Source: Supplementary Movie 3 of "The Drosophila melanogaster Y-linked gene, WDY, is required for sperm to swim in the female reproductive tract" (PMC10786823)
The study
The authors made CRISPR mutants of WDY, a gene needed for male fertility, and compared the sperm of mutant and control males in the male and female reproductive tracts.

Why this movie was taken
It is the control for sperm recovered after mating. Wild-type (Canton S) females were mated to control males (Y chromosome without the WDY mutation; which control line is not stated). According to the methods, the uterus was torn open 30 min after the start of mating, releasing sperm into a 15 µl drop of PBS on a glass slide. Single panel, brightfield, 50x objective; no fluorescent marker is shown, so grey levels are only optical contrast. The clips were recorded at 60 frames per second for about 8 s, around the edge of the sperm mass; this file has 200 frames, and its playback timing relative to the original is not stated. No clock or scale bar. Tails in different focal planes overlap.

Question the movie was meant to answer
What, if any, movement do the tails of control sperm show after removal from the uterus, and at what rate?

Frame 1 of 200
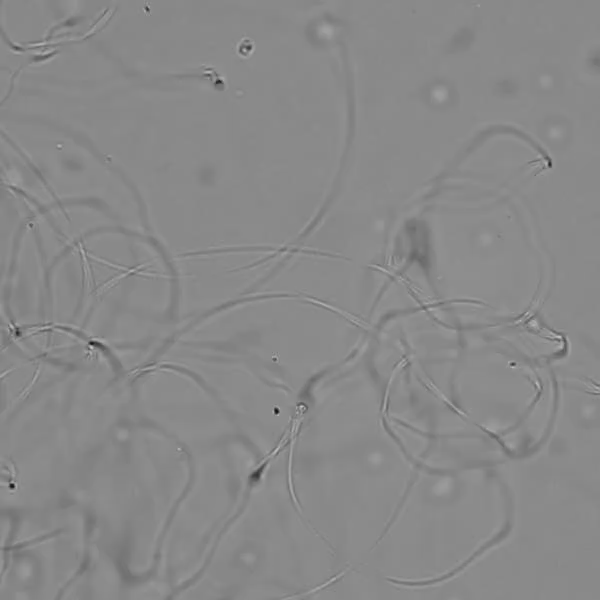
These are *Drosophila* sperm just released from the mated female's uterus, and the threads are their flagella. In this species a sperm is nearly 2 mm long and almost all tail, so each cell probably runs well beyond the field, and I cannot pick out the needle-thin heads. Inside each tail, an axoneme of microtubules runs alongside two long mitochondrial derivatives. Dynein motors burn ATP to slide neighbouring microtubule doublets, and because that sliding is restrained and switched on locally, it becomes bends that travel along the tail. In the female, this beating helps sperm move from the uterus into the storage organs, the seminal receptacle and spermathecae.

These sperm come from males with intact WDY, so they set the baseline for the mutants: do tails beat after ejaculation and removal into saline, and how often?

At the edge of the mass the tails are spread loosely enough to follow individually in places. They hold broad arcs and loops, with a few tighter bends, and many pass in and out of focus, so they curve in three dimensions. Those bends could be waves caught mid-beat, or passive coiling of a very long, flexible filament. A single frame cannot separate these; bends that travel repeatedly along a tail would indicate active beating.

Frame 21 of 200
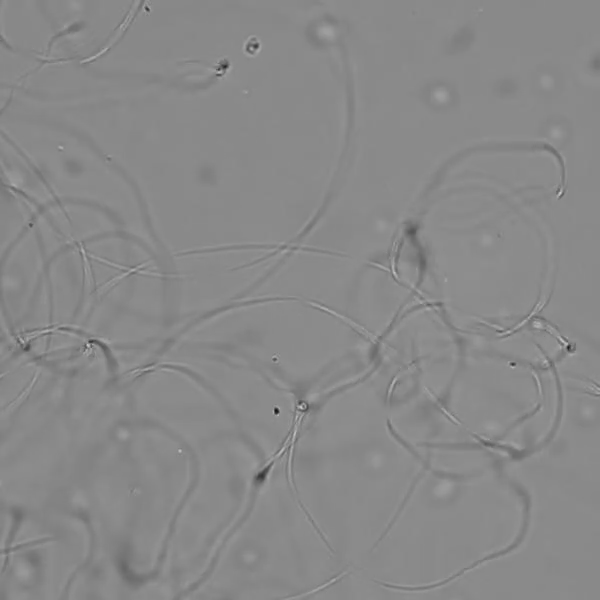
The control sperm are beating. Dynein-driven sliding is bending the axonemes after removal from the female, which answers the question left open at the first frame. In the loose coil at the edge of the mass, one tail's outer hook folds and reopens about every six frames: it is open at frames 1, 7, 13 and 19. Other tails are faster. The end of the free arch above the coil folds about every 3.6 frames, and a curled tail at the upper edge of the mass turns down about every three. Recurrence like this points to a cyclic motor rather than elastic uncoiling.

These repeats equal about 10, 17 and 20 Hz if every 60 fps frame was kept, or 4, 7 and 8 Hz if 200 frames span 8 s. High-speed imaging elsewhere gave about 15 Hz for control sperm from the uterus (PMC5765343), which favours the first scale.

The lower loop gains gentle undulations, probably bends passing along it. Several long arcs near the centre and many suspended particles barely move, so bulk flow is a poor explanation. Those quiet stretches may be inactive or held in the tangle.

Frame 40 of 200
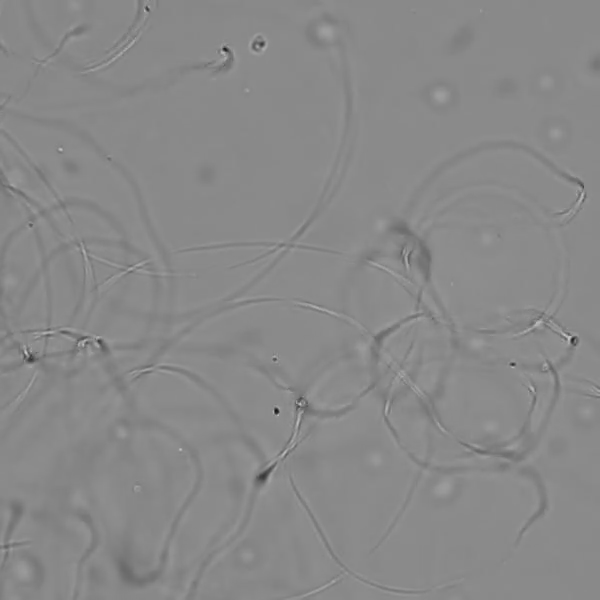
The flagella keep beating, and the free arch above the coil shows bends travelling along a tail. At frame 31 its end hangs as a long drop; by 32 a sharp shoulder has formed, and by 33 that bend has run out to the visible end as a point. The same sequence repeats at 35, 36 and 37, and the end is folding again at 40, about 3.6 frames per beat, or 17 Hz at 60 fps (7 Hz if 200 frames span 8 s). Repeated bends moving one way fit dynein activity switching along the axoneme. With fewer than four frames per beat, the outward direction is likely rather than certain. Drosophila sperm move tail-first in the female tract (PMC3098850), so without a head I cannot say which end this is.

Beside the coil, the hook keeps its slower rhythm, folded near 27–29, 34–36 and 40. At the opposite side of the mass a turning tail comes into focus and darkens near 30, 33 and 37, so several tails are active at once.

Part of the lower loop fades while a hook and the far stretch remain, probably because the tail tilts out of focus. The long central arcs stay nearly still, so beating is uneven across the mass.

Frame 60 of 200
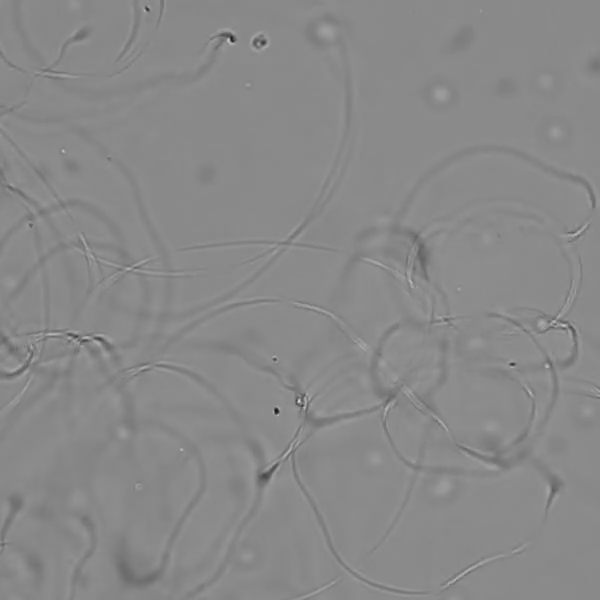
The control flagella keep beating, in the coil and well beyond it. At the upper edge of the mass a curled tail end turns over about every three frames (42, 45, 48, 51, 54, 57) while it also climbs slowly, and the round particle beside it hardly moves. That favours local dynein-driven sliding over drift, at about 20 Hz if every 60 fps frame was kept, or 8 Hz if 200 frames span 8 s.

The free arch also continues, its end coming to a point near 41, 44, 48, 51, 55 and 58. Below the coil, the bend where the lower hook turns sharpens near 44, 48, 51, 54, 57 and 60. The coil's outer hook is slower and less even: it is folded near 40–42, 46–49, 53–55 and again at 57–58, and open near 43–45, 52 and 60. Most of its repeats take six to eight frames, but the last is shorter. Tails in the same drop therefore beat at different rates.

The lower hook now nearly lines up with the loop's far part, as expected if that stretch had only left focus. The central arcs remain almost still, perhaps held by entanglement or between bouts of activity.

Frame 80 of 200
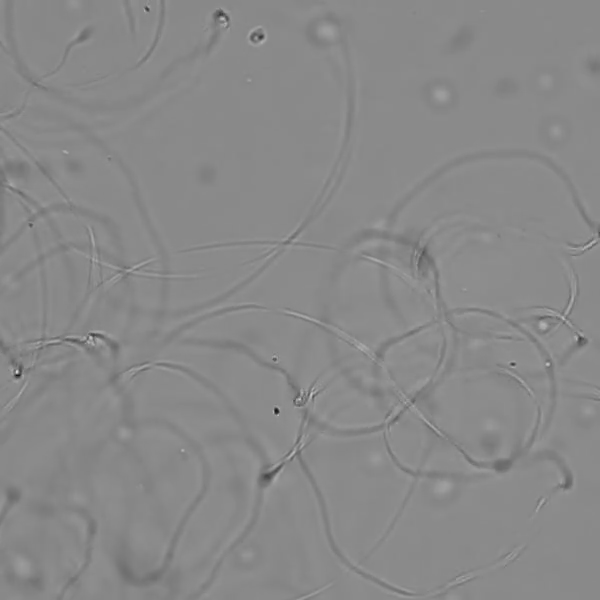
The control flagella keep beating, with quick local bends riding on slower reshaping of whole tail lengths. Beside the coil, the outer hook is open at frames 60, 64, 70 and 76 and folded between, a repeat of about five to six frames: roughly 11 Hz if every 60 fps frame was kept, or 5 Hz if 200 frames span 8 s. The lower hook is quicker, folding near 64, 67, 71, 74 and 78. The free arch points at 63, 66, 70, 73 and 78, so both repeat about every 3.5 frames. The coil's inner corner sharpens and rounds at a similar pace.

Over the whole interval the coil itself opens. Its inner loop widens from a small ring into a broad curve, and the tangle beside it spreads towards overlapping loops. This takes many beats, so it is not a single stroke. Beating may gradually slide the tails through their crossings, or stored bending may be released as they slip; the movie cannot separate these.

One central arc flattens where it runs toward the coil, perhaps pulled by moving neighbours, while another remains still; the central tails are therefore not uniformly fixed.

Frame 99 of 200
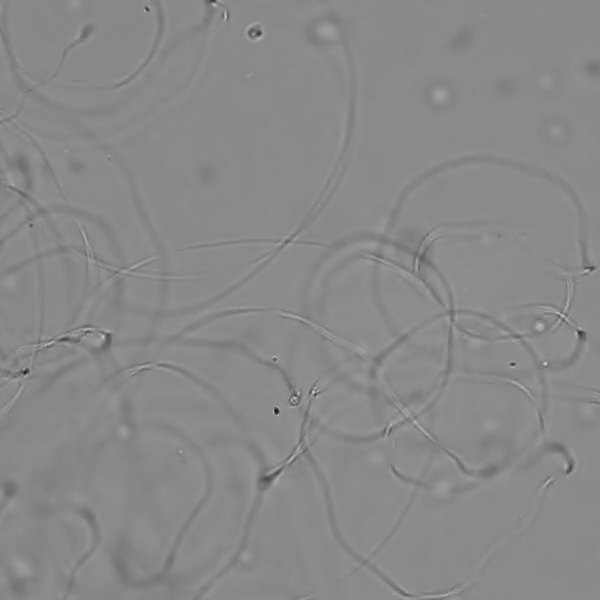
The control flagella keep beating, and their quick bends stay fairly regular while the coil goes on opening. The outer hook is open at frames 81, 88 and 94 and folded near 83–86 and 90–92, a repeat of six to seven frames: about 9 Hz if every 60 fps frame was kept, or 4 Hz if 200 frames span 8 s. The lower hook folds about twice as often, near 81, 85, 88, 91, 94 and 97. The coil's inner corner, where two tails cross, sharpens and rounds every three to four frames. Elastic release alone would not make a bend return this often; renewed dynein-driven bending is likelier, though a neighbour could be pushing at the crossing.

Slower change builds over many beats. By the end of the interval the coil has spread into wide, nearly circular loops that overlap. The turn near the free arch's visible end has moved down toward the outer hook while it still folds and opens every few frames, so the whole tail length is shifting as it beats.

Part of the lower loop fades by frame 99, probably leaving focus. Most long central arcs stay nearly still.

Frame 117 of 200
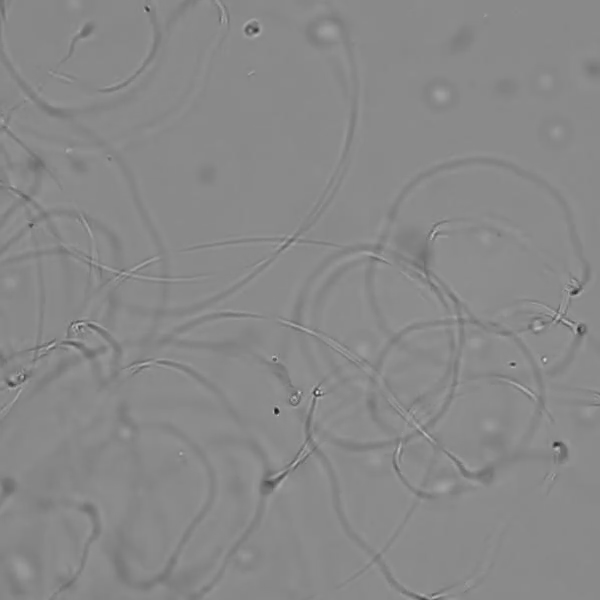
The control flagella keep beating in several separate places, each at its own pace. At the side of the mass opposite the coil, a sharp turn in a tail bundle swings and returns about every three frames, or 20 Hz if every 60 fps frame was kept and 8 Hz if 200 frames span 8 s. Separated tails cycling in place point to each axoneme's own dynein activity rather than a shared current.

Beside the coil, the outer hook is open near frames 101, 108 and 115 and sharpest near 104, 111 and 117, so a full repeat takes six to seven frames, about 9 Hz at 60 fps. The lower hook alternates between a curl and a nearly upright, end-on form about every 3.3 frames, while the whole segment rises toward the coil. Tilting through the focal plane accounts for part of its darkening.

The turn near the free arch's end has come down almost to the outer hook. It now darkens every two to three frames, faster than at the start of the clip, although a beat this quick is close to what the frame rate can resolve. Most central arcs remain still, and the coil keeps its wide overlapping loops.

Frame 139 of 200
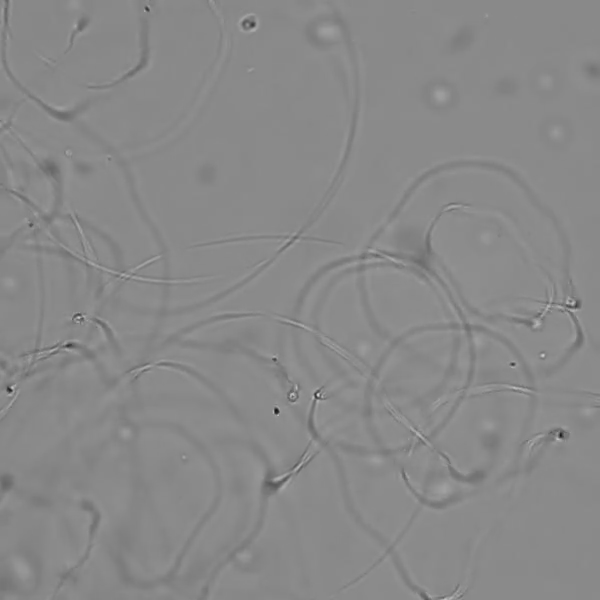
The control flagella keep beating, and the outer hook beside the coil is changing rhythm. It is sharp near frames 117, 125, 131 and 136, but a weaker fold now shows between some of these, as at 121, so its shape partly returns after about four frames as well as after seven. Every second bend may earlier have been larger, with the two becoming more alike; or this stretch may now bend more often. Dynein timing or the load from neighbouring tails could do either.

Beyond the coil, the short hooked segment swings steadily: it points down at 118, 121, 128, 131, 135 and 138 and lies sideways at 120, 123, 126, 129, 133, 136 and 139. That is about 3.2 frames per beat, near 19 Hz if every 60 fps frame was kept or 8 Hz if 200 frames span 8 s. The tail bundle on the opposite side keeps a three-frame cycle.

In the upper tail group, corners also come and go every three frames, while the once-round loop slowly begins to draw in on its lower side. The free arch becomes narrower. Part of the lower loop stays faint, probably out of focus. The long central arcs and nearby particles barely move, which again argues against bulk flow.

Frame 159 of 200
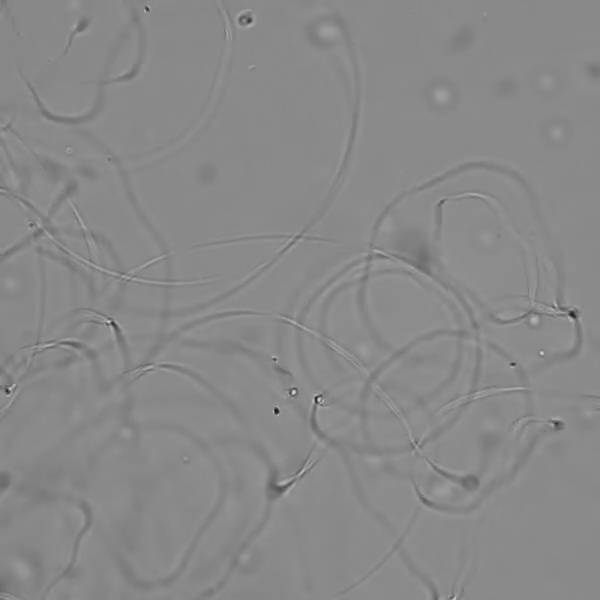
The control flagella keep beating, and the tail bundle opposite the coil gives the cleanest rhythm so far. Its sharp turn passes through the same three shapes in order and returns every third frame, looking alike at 146, 149, 152, 155 and 158. That is 20 Hz if every 60 fps frame was kept, or 7.5 Hz if 200 frames span 8 s. A beat this steady suggests regular switching of dynein along that stretch, with no sign of fatigue in saline.

Beyond the coil, the short hooked segment lies sideways at 139, 143, 146, 149, 152, 155 and 159, about 3.3 frames per beat. The coil's outer hook now sharpens near 143, 146, 150, 154 and 157, three to four frames apart, so it bends nearly twice as often as it did early in the clip.

The upper tail group also cycles about every three frames, alternating between a corner and a rounder curve. Beneath this, its loop has slowly pinched into two lobes, a change of layout that persists from beat to beat. The free arch narrows as well and gains a corner near its base. Most central arcs remain still, so the contrast between beating and quiet lengths persists.

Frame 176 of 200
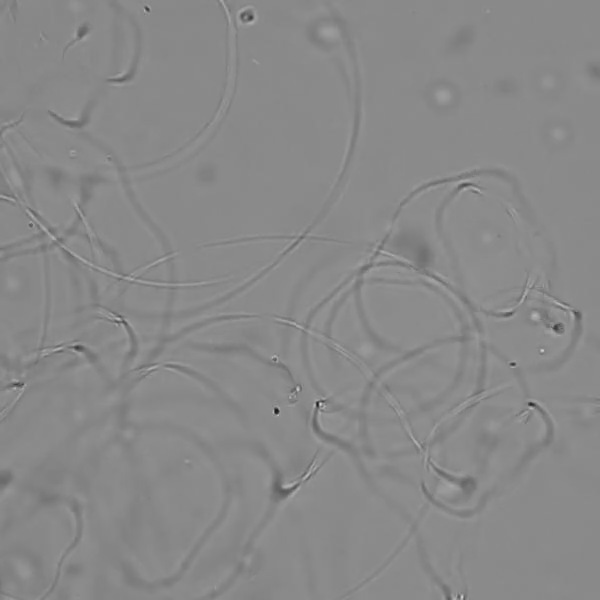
The control flagella keep beating, and the short hooked segment beyond the coil shows a full stroke. It lies sideways at frames 159, 162, 165, 168, 171 and 174. One frame after each of these it is a rounded hook, and one frame later its end is folded back. Five such cycles fill 15 frames, about 20 Hz if every 60 fps frame was kept, or 7.5 Hz if 200 frames span 8 s. The tail moves through an ordered series of bends, as expected when dynein activity switches along the axoneme, rather than jumping between held shapes.

The coil's outer hook sharpens near 162, 165, 170 and 173. The upper tail group closes to a corner near 163, 166, 170 and 173 and rounds between, so both repeat about every three to four frames.

A curled tail end now slips past the crossing at the outer hook, appearing inside it as a small dark curl from about 166. It is probably the end of the free arch, which had been coming down toward the hook, and it keeps changing shape there. The arch itself grows narrower and taller. Most central arcs stay still.

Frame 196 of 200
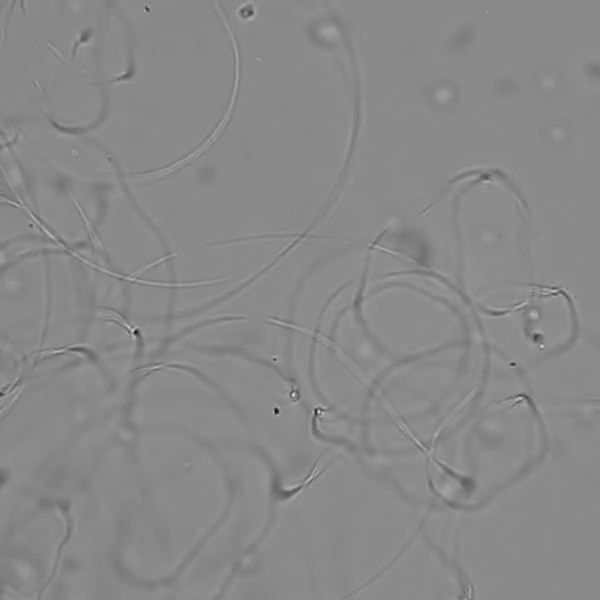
The control flagella are still beating late in the clip, with no obvious slowing. The short segment beyond the coil shows a squared corner at frames 177, 180, 184, 187, 190 and 193 and a rounded hook one frame after each, about 3.2 frames per beat. The coil's outer hook is sharp near 177, 180, 184, 188, 192 and 195, about 3.6 frames per beat. These are near 19 and 17 Hz if every 60 fps frame was kept, or 8 and 7 Hz if 200 frames span 8 s. The outer hook now beats at nearly the pace of its neighbours.

The kink at the coil's inner side and the corners of the upper tail group also return every three to four frames. The curled tail end inside the outer hook stays there and keeps turning over.

Across these beats the layout still changes slowly: the short segment opens out into a broad loop beside the coil, the free arch stays tall and narrow, and the upper loop remains two-lobed. Rapid bending in place can therefore go with slow net movement of a tail. Most central arcs remain still, so these control sperm beat robustly after leaving the uterus, though not everywhere.

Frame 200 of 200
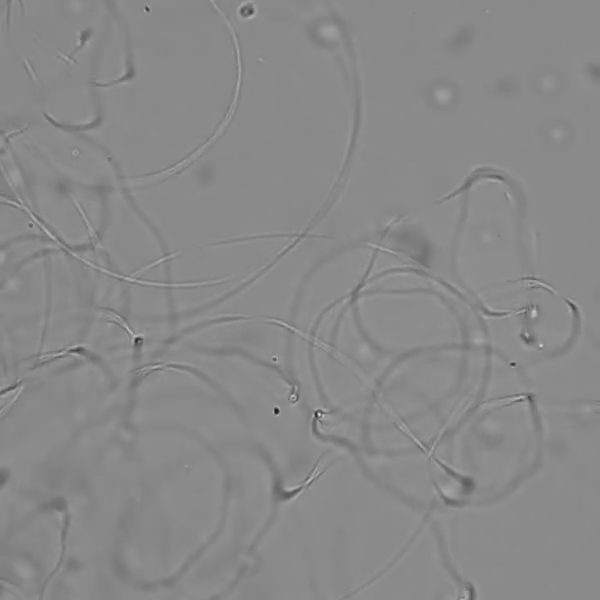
The control flagella are beating to the last frame, in the three- to four-frame cycles seen through much of the clip. Frame by frame, the short segment beside the coil runs through a folded bend at 196, a squared corner at 197 and a rounded hook at 198, then repeats the fold at 199 and the corner at 200. The free arch's tip also looks similar at 196 and 199. The coil's outer hook is slightly slower: sharp at 195, open at 196–197 and sharp again at 199. Dynein activity therefore switches about 15 to 20 times a second along these tails if every 60 fps frame was kept, or 6 to 8 times if 200 frames span 8 s.

About 15 Hz has been measured at 300 frames per second in control sperm taken from the uterus (PMC5765343), so the first scale is more likely.

The long central arcs barely move even between consecutive frames. Vigorous beating thus stays local, either because those lengths are inactive or because the tangle holds them.

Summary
These control sperm were beating actively in saline after leaving the uterus, from the first frames to frame 200. Each flagellum is driven by dynein, which burns ATP to slide axonemal doublets; restraint and local switching turn sliding into bends. Tails in the coil at the mass edge and in the upper group were already cycling by frame 21, and a bundle opposite the coil joined them in focus from about frame 30. Nearby particles hardly moved, which argues against bulk flow. Most active tails repeated their shapes every 3 to 3.7 frames. The coil's outer hook took six to seven frames early on, then three to four after about frame 140. Over many beats the coil spread into wide overlapping loops, the upper loop pinched into two lobes, and a curled tail end slipped past the outer hook. Most long central arcs stayed nearly still. The clip lasts about 3.3 s if every 60 fps frame was kept.

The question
The movie shows that control tails bend repeatedly and vigorously in several separate places throughout. Their usual repeat of 3 to 3.7 frames is about 16–20 Hz if every 60 fps frame was kept, or about 7–8 Hz if 200 frames span 8 s. The cleanest case, the bundle opposite the coil, held a three-frame cycle from about frame 130 to 165. The outer hook began near 9–10 Hz on the 60 fps scale, and the free arch's end may exceed 20 Hz, which is close to the limit of the recording. Other work found about 15 Hz in control sperm from the uterus and 6 Hz from the seminal vesicle (PMC5765343); this favours the 60 fps scale but does not prove it. The movie alone cannot show how WDY mutants differ.

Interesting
First, most central arcs stay still while tails nearby beat. These could be inactive sperm, entangled stretches, or quiet parts of beating cells. I am confident of the contrast, not the cause. Sparse labelled tails, followed end to end with a viability dye, would separate these.

Second, the outer hook's repeat shortens from six or seven frames to under four, about half. Alternate bends may first have been unequal and then evened out, or the load on this stretch may have eased as the coil opened. I am fairly sure of the change, not its cause. Tracking one labelled tail's curvature at several hundred frames per second would tell these apart.

Third, the coil's loops widen between about frames 60 and 100 and stay changed at 200. Beating may slowly slide or uncoil these tails, perhaps helped by elastic release in saline. I am fairly sure of the rearrangement, not its cause. Dynein or ATP-synthesis inhibition, with volumetric tracking, would show whether it needs motor activity.

